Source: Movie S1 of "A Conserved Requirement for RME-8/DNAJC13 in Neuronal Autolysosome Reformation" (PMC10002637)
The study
The authors ask what the protein RME-8 (DNAJC13 in mammals), a co-chaperone known from work on endosomes and linked to Parkinsonism and tremor in people, does in neurons. They use touch neurons in living, intact C. elegans and mouse cortical neurons in culture.

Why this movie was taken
It shows lysosomes live in the cell body of an ALM touch neuron in a temperature-sensitive rme-8 mutant, rme-8(b1023ts). A companion movie shows the same marker with normal rme-8. Green is LMP-1::mNeonGreen, a lysosomal membrane protein (the worm LAMP1) expressed only in touch neurons from the mec-7 promoter. In most of the paper's experiments, worms were moved from 15 to 25°C at the L4 stage to inactivate RME-8, imaged 24–30 h later as young adults, and immobilised with levamisole under a 100x spinning-disk confocal. Single panel, one frame per second for 45 s; no scale bar or printed clock.

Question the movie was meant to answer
What do LMP-1-labelled lysosomes look like, and how do they behave over time, in a neuron lacking normal RME-8 function?

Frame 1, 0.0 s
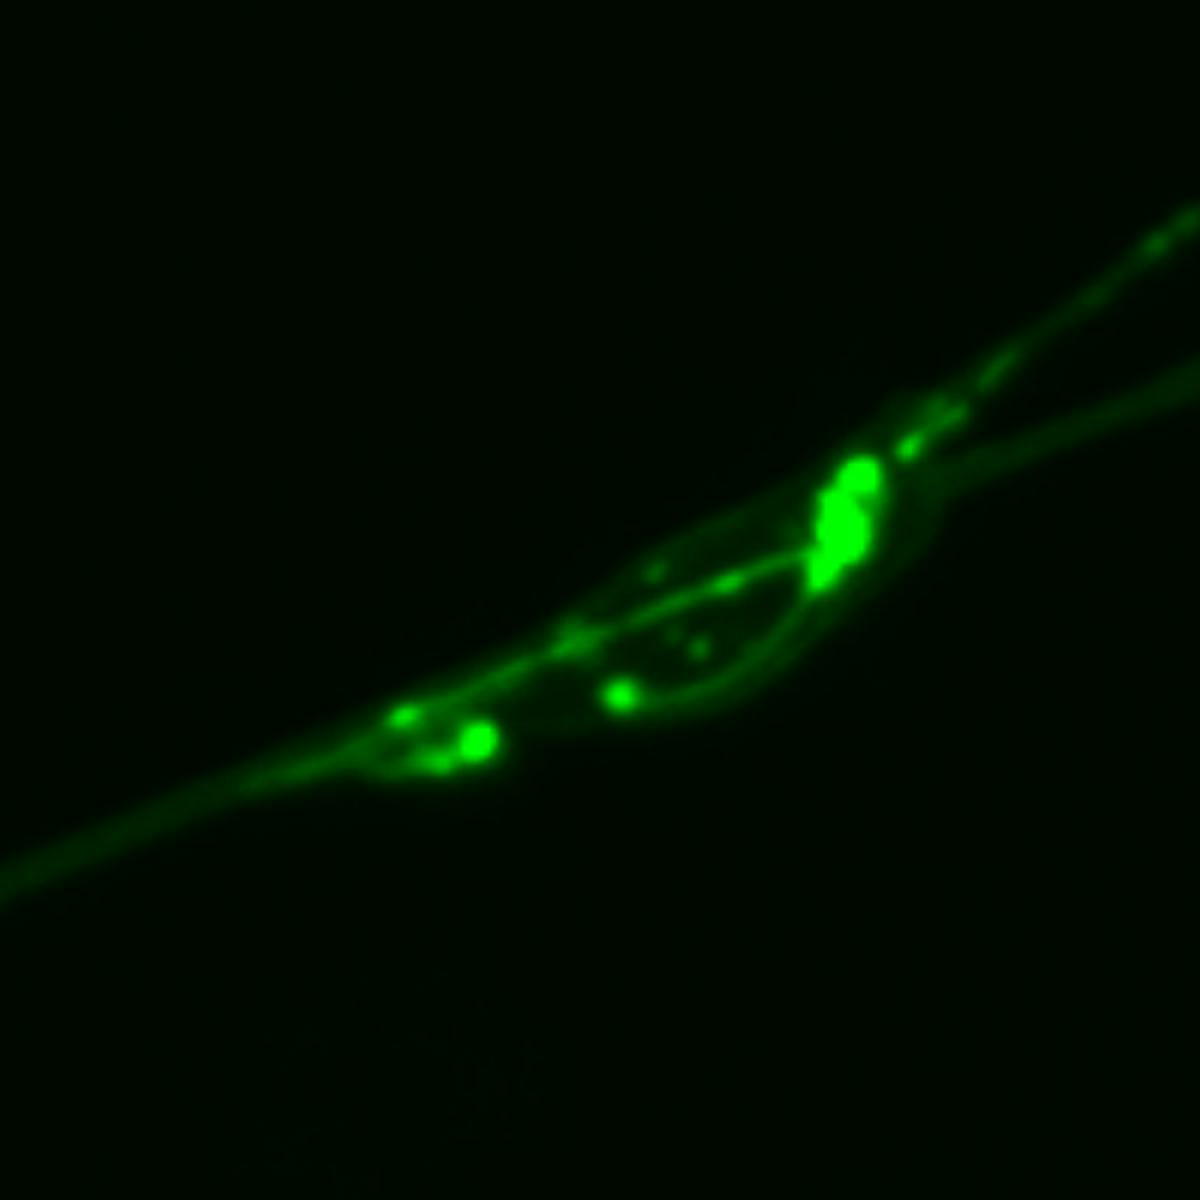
The cell is an ALM touch neuron in an intact worm, and LMP-1::mNeonGreen outlines the membranes of its lysosomes, with a faint haze that probably includes plasma membrane. Lysosomes are acidic compartments that digest cargo delivered by endosomes and autophagosomes. From other work, they regenerate after digestion by extending membrane tubules, which are cut so the pieces can mature into new lysosomes; molecular motors help pull the tubules out and dynamin helps cut them. RME-8 is a J-domain protein that stimulates Hsc70 to dismantle protein assemblies on endosomes. The movie asks how lysosomes look and behave when that activity is impaired.

In this mutant, much of the lysosomal membrane is gathered in a lobed mass at one end of the spindle-shaped soma, with only a few small, dim vesicles elsewhere. Two long, thin tubules appear to arise from this mass. One runs across the soma toward the opposite process, carrying small swellings; the other curves along the cell margin to a round, bulb-like end, probably skirting the nucleus. Other lysosomes sit at the far end of the soma and in one process. Such long tubules could reflect excess outgrowth or failed scission; a single frame cannot separate these. The mass is saturated, so its individual lysosomes are not resolved.

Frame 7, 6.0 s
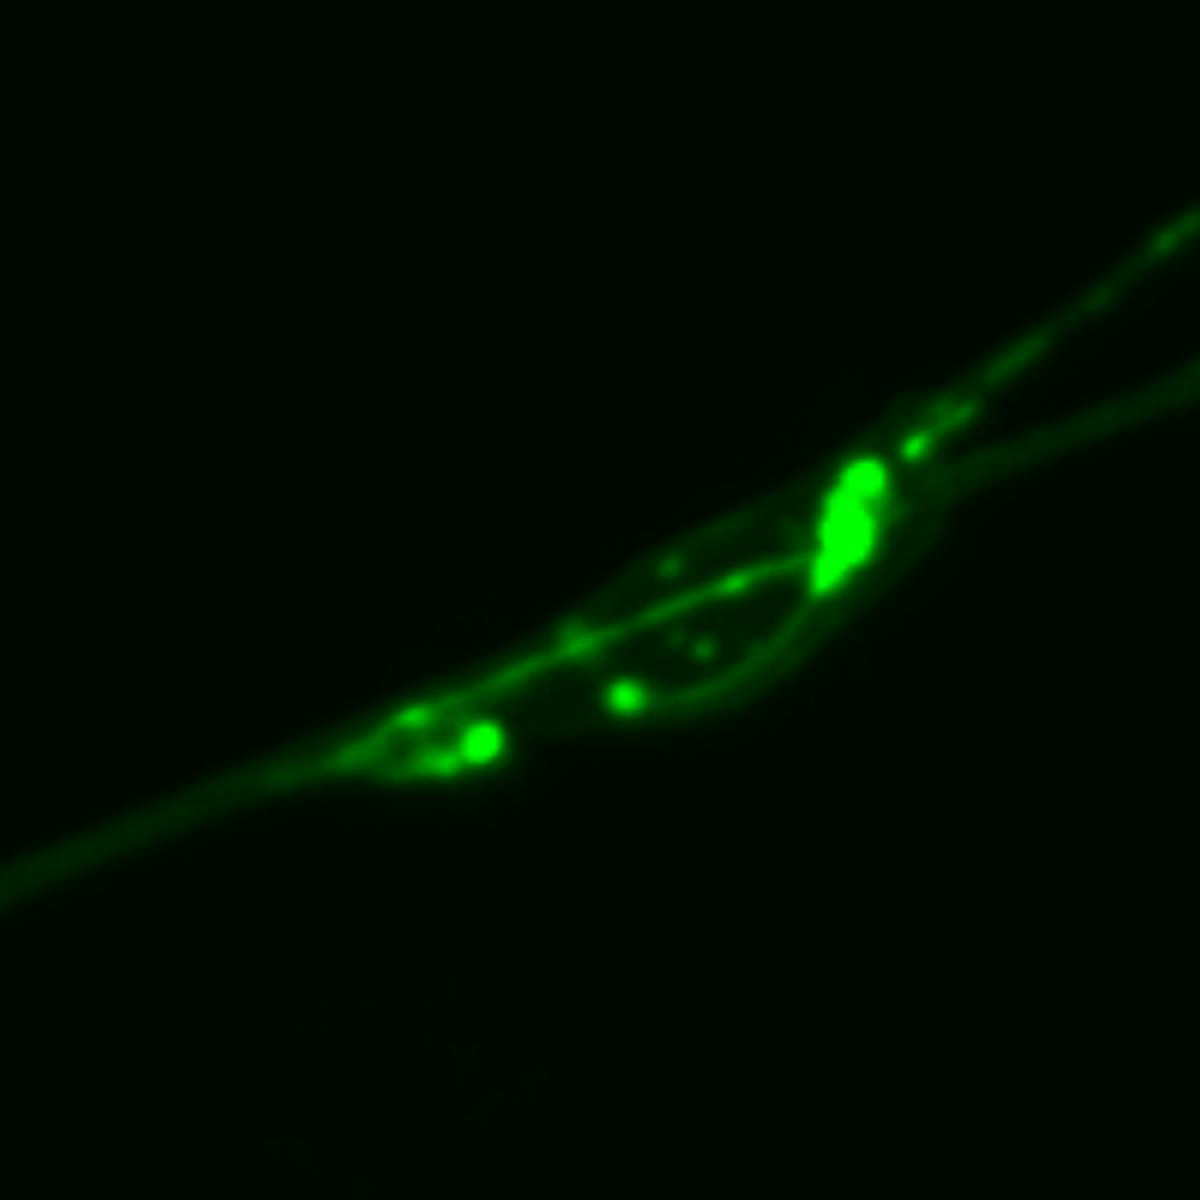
The long tubules persist without detaching. Both keep their course, and neither the one crossing the soma nor the curved one with the bulb shows a visible break over six seconds. Stable attachment would fit slow or failed scission, but six seconds is too short to say so, because normal fission may also be infrequent. The bulb, probably a swelling at the tubule end or a lysosome touching it, moves only with the slight drift of the whole cell.

The membrane is more dynamic at the far end of the soma. The streak reaching into the process appears to draw back toward the cell body, leaving brighter signal at the process base, while the nearby swelling stretches out. This could be tubule retraction or motor-driven transport, though a tilt out of the focal plane would look similar. A small vesicle near the soma edge shifts slightly at first and then stays put, so it may be tethered. The mass stays lobed and anchored.

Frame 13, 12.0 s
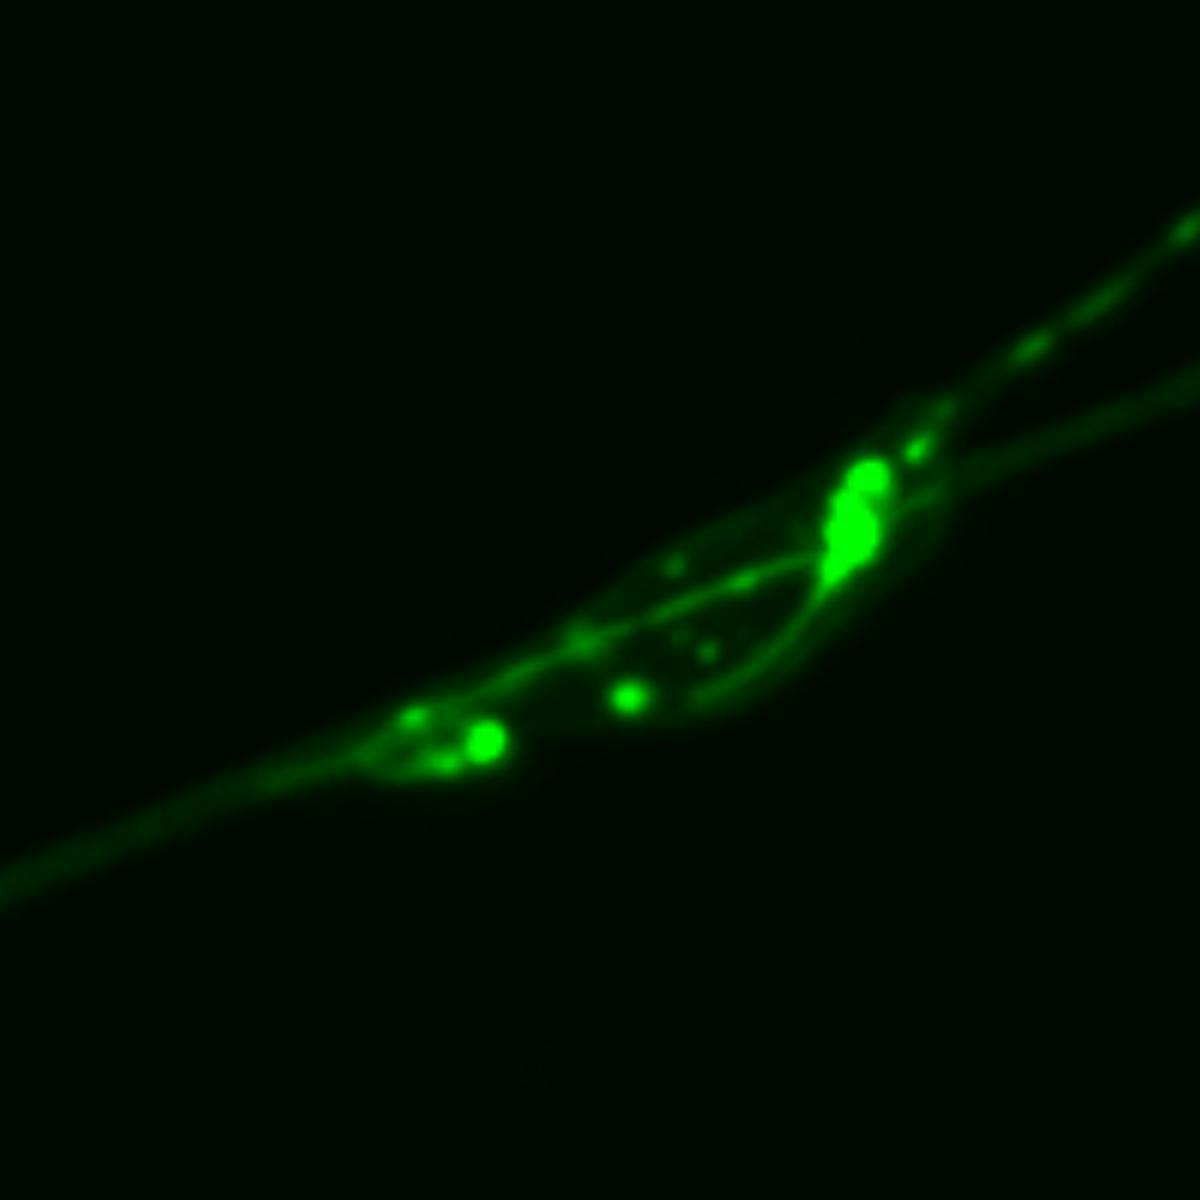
The curved tubule lets go of the bulb between 6 and 7 s. Its free end snaps back toward the lysosomal mass, then from about 10 s creeps out again toward the bulb without reaching it, while the bulb stays in place at the same size. This could be scission near the tip, or a tubule releasing a neighbouring lysosome it had only touched or briefly joined; a change of focus is less likely because the bulb and nearby vesicles stay equally sharp. This mutant can therefore break such links, yet most of the tubule survives, still rooted in the mass.

In the same second, a short tubule shoots from the mass toward the second process, enters its base by 8–9 s and shortens again by 12 s without disappearing. In the first process an elongated carrier moves away from the soma, fastest around 8–10 s and then slowing, with other streaks ahead of it also advancing. Microtubule motors, probably kinesin, are therefore still working. The soma-crossing tubule keeps its course but dims near its middle, which may be thinning rather than a break.

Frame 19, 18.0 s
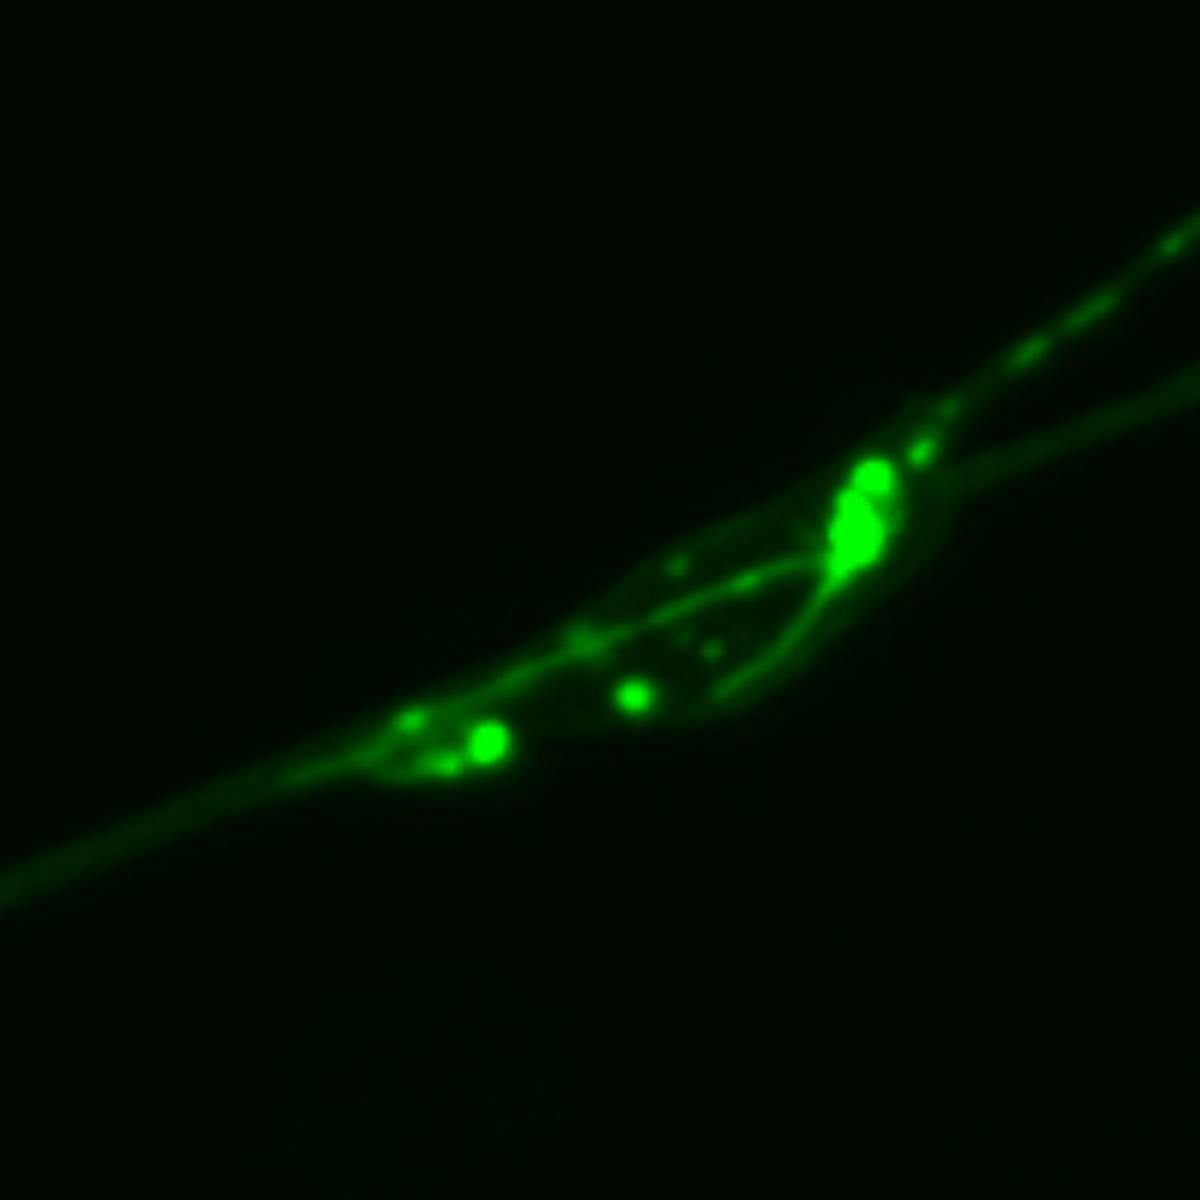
The curved tubule reverses abruptly rather than retracting steadily. Its tip reaches a little farther toward the bulb at 13 s, then snaps back between 13 and 15 s and stays short to 18 s, leaving the tubule straighter while its base stays on the mass. The gap to the bulb widens because the tip recedes; the bulb moves only with the cell. So sudden a shortening suggests the tubule lost a distal anchor or motor pull, letting membrane tension draw it in, although a dim tip leaving the focal plane could look similar.

The short tubule entering the second process behaves alike. It lengthens again from 12 s to 16 s, shrinks to a stub at 17 s and is gone by 18 s, leaving a small bump on the mass. No detached piece is visible, so its membrane was probably reabsorbed.

The soma-crossing tubule persists, its dim stretch still without a clear break. In the first process, the carriers have essentially stalled, so the earlier outward run was brief.

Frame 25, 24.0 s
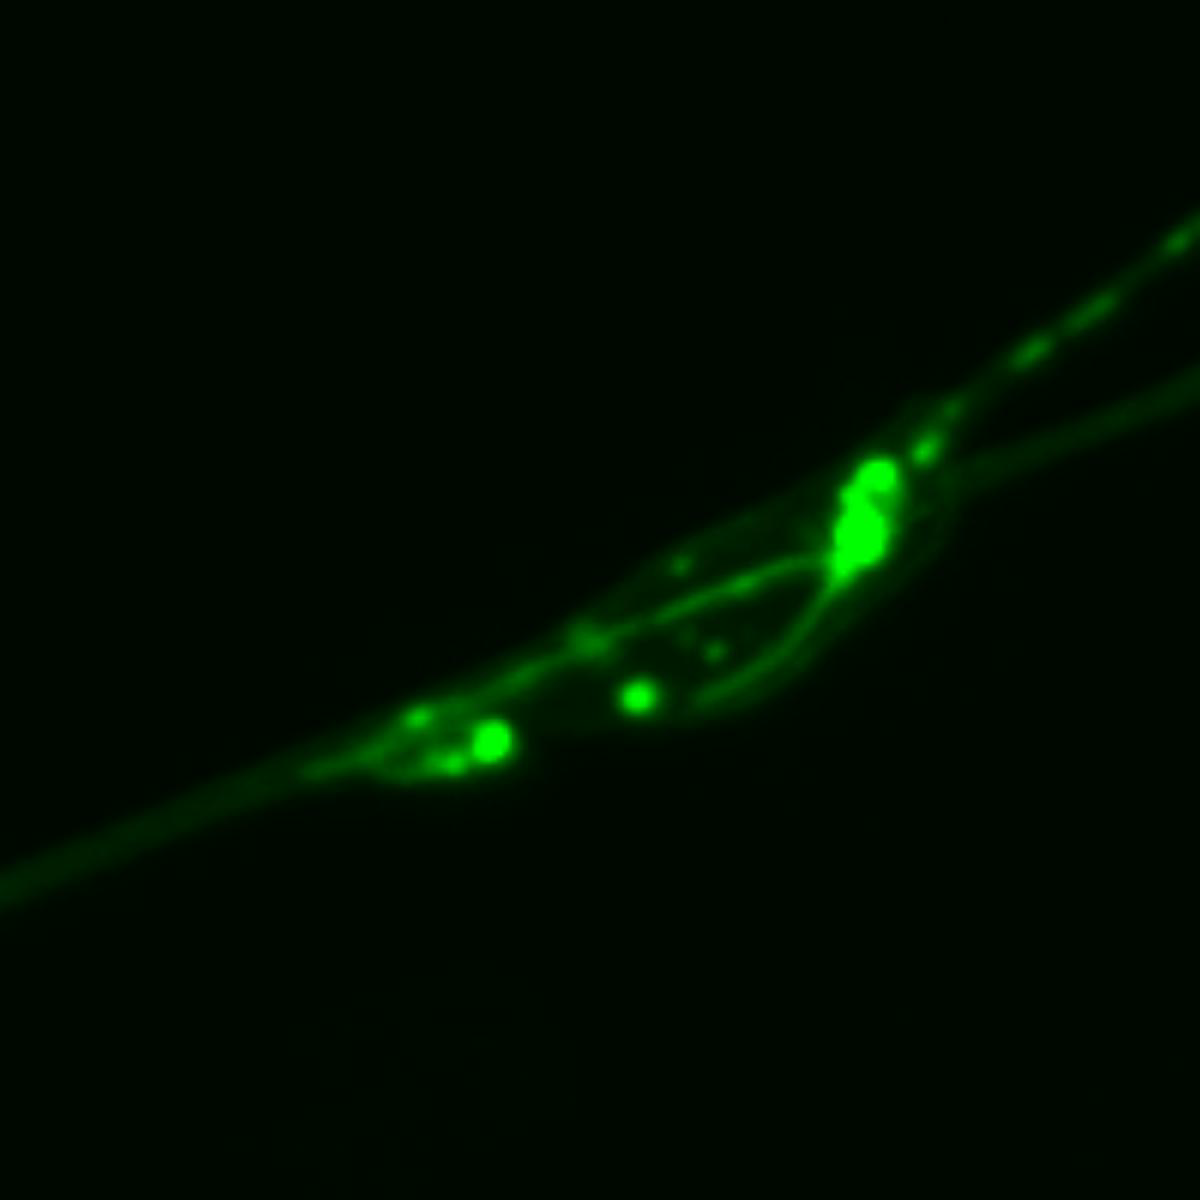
The curved tubule switches between short and long within a second or two. Still rooted in the lysosomal mass, it lengthens briefly at 19 s, is short again by 21 s, then bows back toward the cell margin from 22 s and at 24 s reaches closer to the bulb than at 18 s, without rejoining it. The bulb moves only with the slight drift of the cell, so the tubule itself is changing. A motor or growing microtubule probably pulls on it in bouts, opposing membrane tension. The tubule could instead be swinging in and out of focus, as the dim tip makes its exact end uncertain, though nearby lysosomes stay sharp. Either way, any loss of pull is temporary.

The soma-crossing tubule keeps its course and swellings, and its dim stretch remains connected, favouring a thin neck over a completed cut. No tubule visibly releases a fragment. In the process beyond the mass, carriers stay nearly stationary. At the opposite end, the faint streak entering the process draws slightly back toward the soma.

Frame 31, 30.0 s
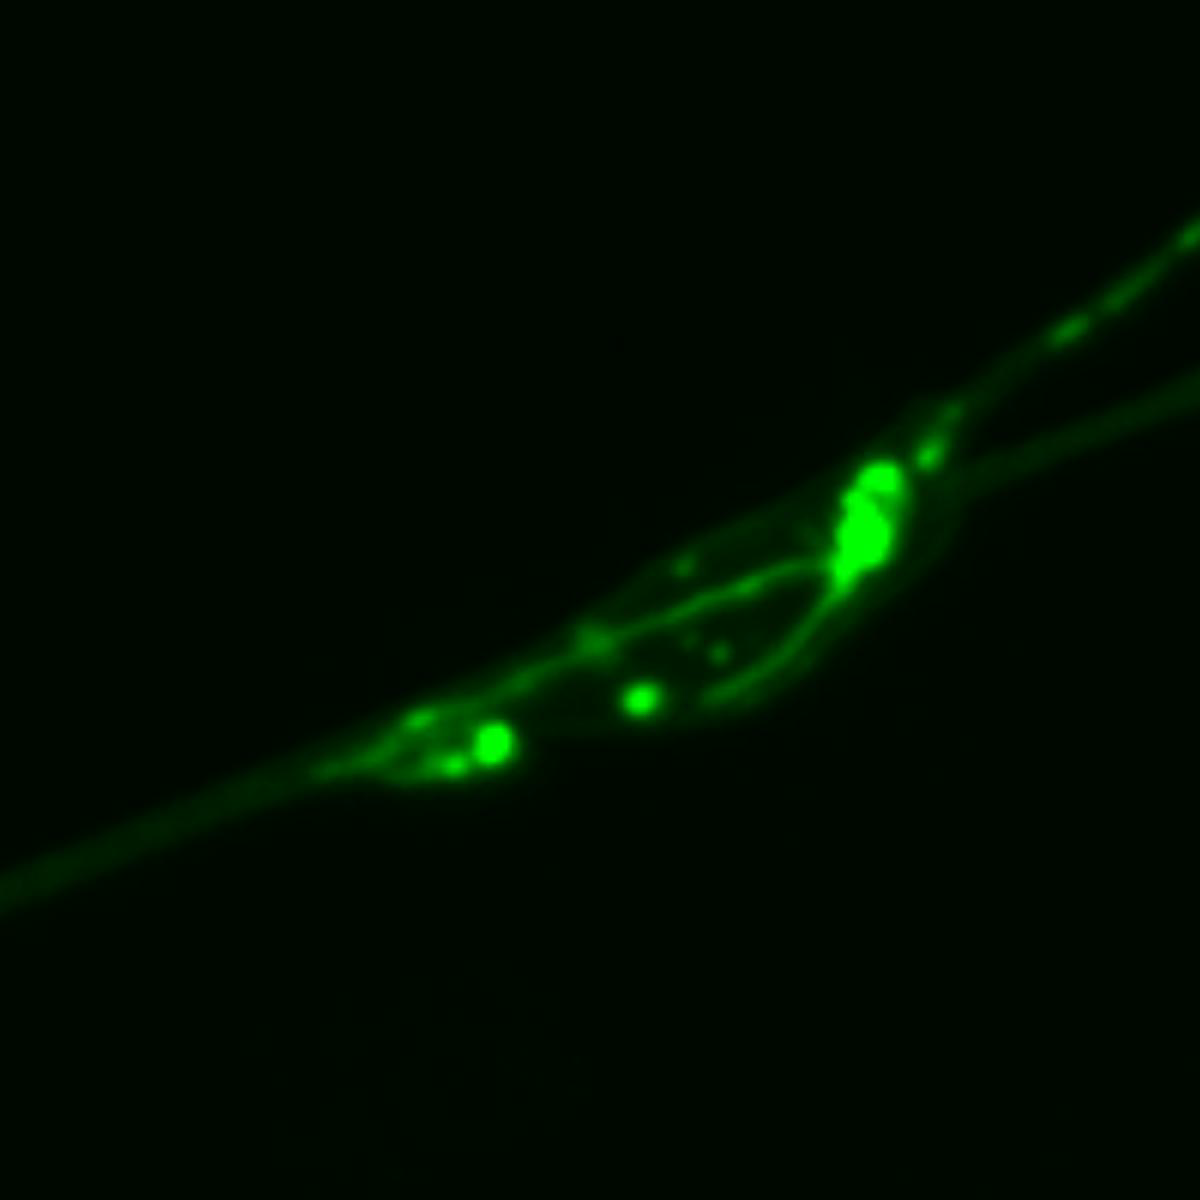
Transport resumes in the process beyond the lysosomal mass. Two carriers that had been stalled set off away from the soma at about 27 s, slow by 29 s and then pause, while the vesicle at the process base moves only with the cell. This second brief run shows that the earlier stall was a pause, and kinesin probably drives it. Because the two carriers keep nearly the same spacing, they may be parts of one thin tubule or share the same track.

The curved tubule is still rooted in the mass and still being tugged back and forth. Its tip comes closest to the bulb at 25 s, snaps back between 26 and 28 s as the tubule straightens, then bows outward and nearly regains its starting length by 30 s without touching the bulb. This supports intermittent pulling against membrane tension, although movement of the dim tip through focus could contribute.

The soma-crossing tubule brightens along its dim stretch from 25 to 28 s, as if the thin neck widened or refilled, which argues against an earlier cut. No tubule visibly sheds a fragment.

